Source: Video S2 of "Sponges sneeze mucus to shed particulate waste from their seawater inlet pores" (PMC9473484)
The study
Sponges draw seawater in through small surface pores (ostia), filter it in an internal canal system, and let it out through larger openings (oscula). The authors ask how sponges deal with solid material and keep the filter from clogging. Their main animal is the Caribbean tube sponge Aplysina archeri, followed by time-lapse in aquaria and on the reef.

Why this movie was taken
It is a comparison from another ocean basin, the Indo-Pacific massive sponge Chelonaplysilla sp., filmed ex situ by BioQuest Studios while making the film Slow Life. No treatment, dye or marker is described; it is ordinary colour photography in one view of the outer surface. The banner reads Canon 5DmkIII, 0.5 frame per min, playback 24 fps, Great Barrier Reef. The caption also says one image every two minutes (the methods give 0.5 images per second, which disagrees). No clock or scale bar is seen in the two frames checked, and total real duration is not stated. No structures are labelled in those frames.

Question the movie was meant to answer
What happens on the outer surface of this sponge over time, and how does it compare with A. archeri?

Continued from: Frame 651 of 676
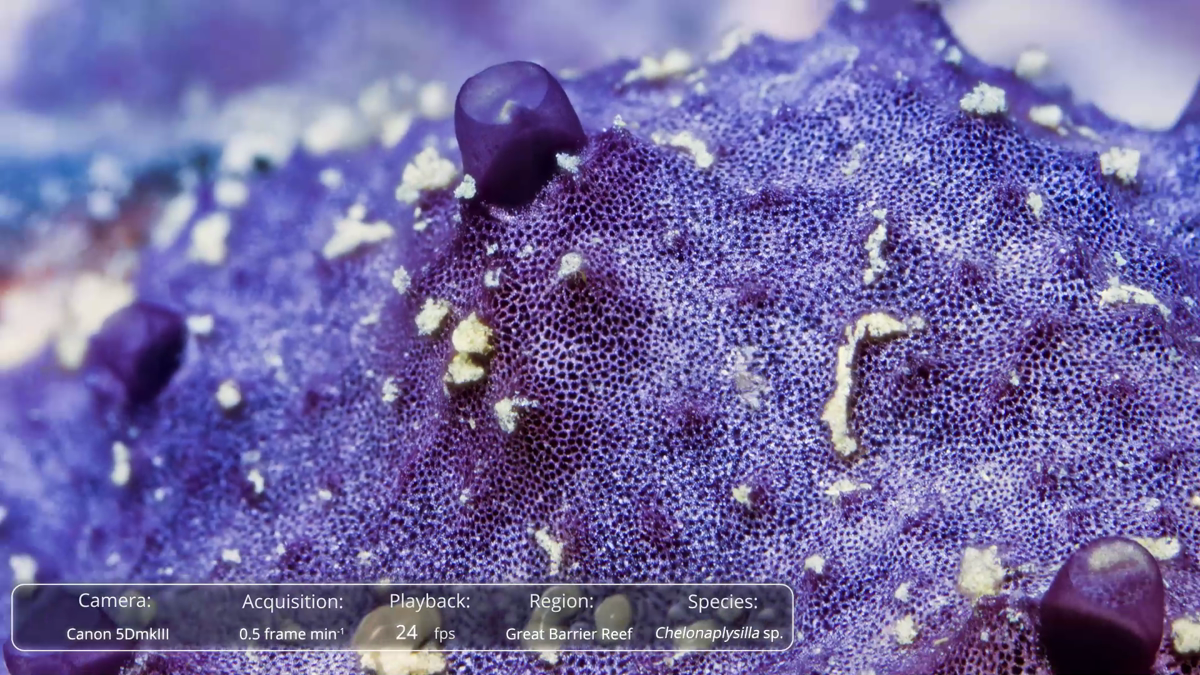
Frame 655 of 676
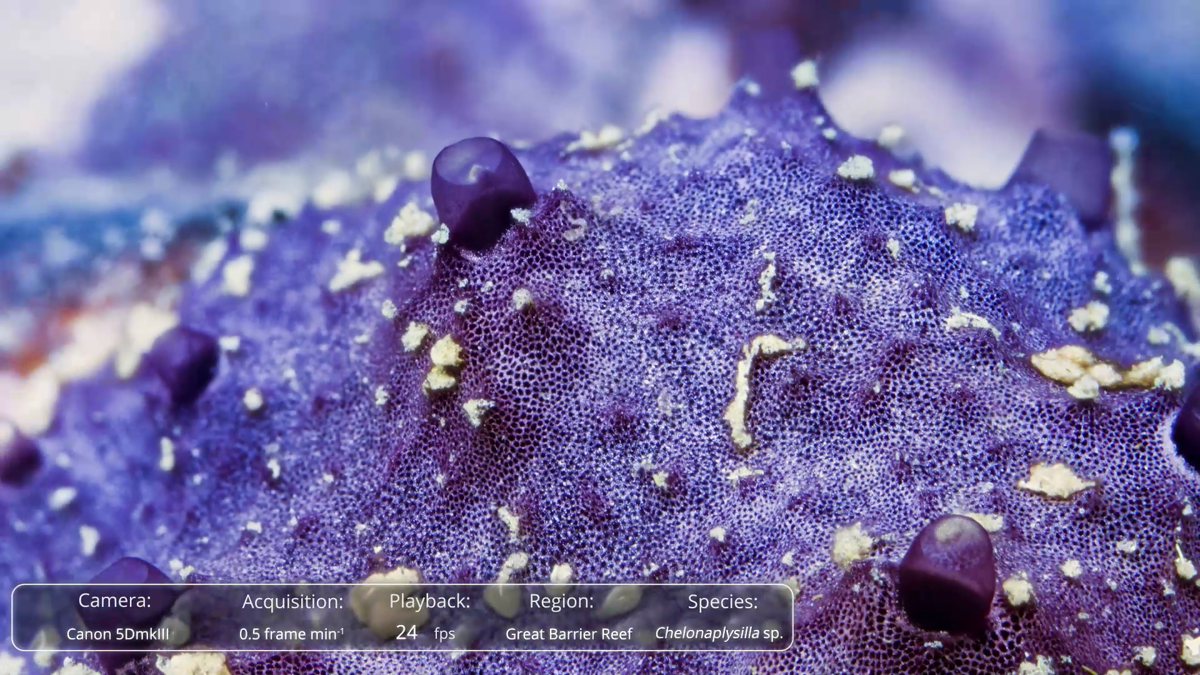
The sponge stays relaxed and keeps most of its waste anchored over these roughly eight minutes at the banner's rate, while a few lighter pieces move quickly. Beside the rear osculum, the bright string turns faint and thin within about two minutes; soon only a pale remnant lies nearer the osculum. Much of it has probably been lost, though frame blending could exaggerate the fading. On the central slope, a filmy clump leaves its place, and a similar faint piece appears downslope next to a small tuft. It probably slid there, which suggests weakly held mucus can shift even without contraction.

The flank clumps and the long string hold firm among low conules and open ostia, so mucus grip varies from piece to piece.

The wider view brings in thick, flaky masses lying in a groove near another osculum, plus more erect oscula around the slope. Heavy waste therefore persists elsewhere, again pointing to many local collecting sites that clear independently.

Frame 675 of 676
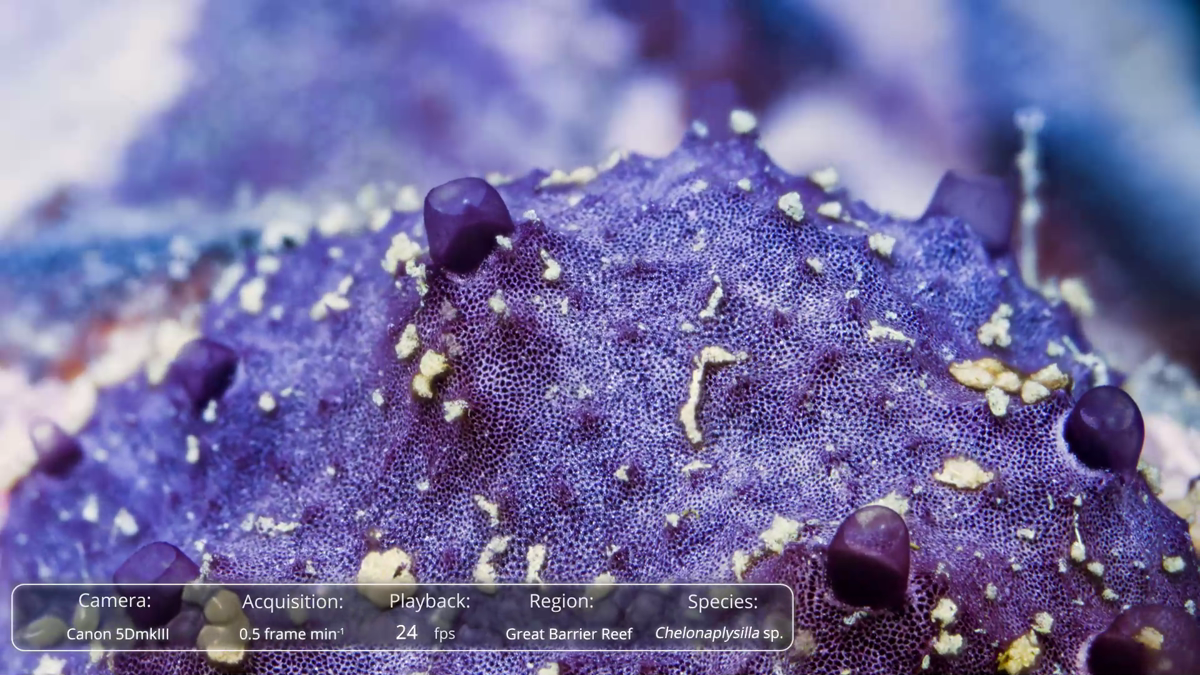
The sponge contracts and recovers as a whole once more. After about eight relaxed minutes at the banner's rate, conules become spines across the slope within four more, and every clearly visible osculum shrinks; the rear one's dark mouth falls to little more than a third. Within another 12 minutes the spines have sunk and the oscula are broad again. So wide a response fits pinacocytes tightening under a shared signal, and its short course matches that of many earlier bouts.

Little waste leaves. The long string, the flank clumps and most of the groove's load survive, so contraction alone does not guarantee shedding; mucus grip probably decides. Afterward, the end of the groove mass splits into rounded lumps, while small pieces just above draw into one stack, so repacking resumes once the skin relaxes.

In *A. archeri*, the wider study describes mucus leaving ostia, collecting at junctions and being shed by contraction. This sponge shows similar gathering and contractions, but the exit of waste from its ostia remains unseen.

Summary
This sponge gathers waste from its inhalant skin into cohesive, probably mucus-bound clumps, moves them, and sheds some, while its skin contracts throughout. All times assume the banner's rate, about 22.5 hours in total. The first bout comes at about 8 minutes and helps turn fine grains into tufts; fewer, bulkier masses stand by 2 hours.

I count about two dozen widespread bouts, plus partial ones. Conules rise into spines and oscula narrow within 4 to 12 minutes, then mostly recover within about 10 to 30. Bouts are typically some 40 minutes apart in the first 13 hours and some 80 minutes apart later, irregularly. Pinacocytes probably pull the skin down around spongin fibres. Several large pieces vanish within four minutes as a bout sets in, at about 4, 5 and 18 hours; others leave relaxed skin, at about 5 and 13 hours. The last bout, near 22 hours, sheds little. Between bouts, grains refill collecting points on conules and near oscula. Ostia mostly stay open, and substantial waste remains at the end. Flow was never shown.

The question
The movie answers partly. It clearly shows surface grains being concentrated into clumps (frames 1 to 59), collecting at marked junctions (frame 243), and the skin contracting from start to finish (for example frames 5, 17, 69, 119, 159, 245, 321, 385, 467, 535, 613, 661). Disappearance of whole pieces as the skin contracts makes contraction-aided shedding likely (frames 119, 159, 535, 569), though departures are hardly caught: at most, translucent strands trail from clumps (frames 35, 137).

The wider study describes *A. archeri* passing mucus out through ostia, gathering it at junctions, and shedding it with contractions. *Chelonaplysilla* resembles this in gathering, contracting and losing waste with contractions. However, no grain is seen leaving an ostium, mucus is inferred, and some loss occurs without visible contraction (frames 151, 401). With only this species filmed, rates cannot be compared.

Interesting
1. Bouts do not begin everywhere at once: they lead from one side or another (frames 57, 67, 85, 383), and they become rarer over the day. Local signals may spread from cell to cell, as in the travelling contractions of a freshwater sponge (PMC11883242), perhaps triggered by waste load. The staggered starts are fairly certain, the trigger is a guess. Adding grains to one patch and mapping where bouts start and how often would test it.

2. Oscula shrink, even to no visible opening, while ostia mostly stay open (frame 385). Squeezed canals might then push water back through the inlets and loosen mucus. The geometry is fairly certain; backflow is a guess. Tracer particles or dye at ostia and oscula during a bout would test it.

3. Release is selective: neighbouring clumps leave or survive the same contraction (frames 159, 535), and cleared conules refill (frames 449, 651). Conules may be fixed collecting points where mucus grip, clump size or local water movement decides what goes. The selectivity is clear, the cause unknown. Mucus staining, adhesion measurements and controlled flow, with clumps followed through many bouts, could separate these.

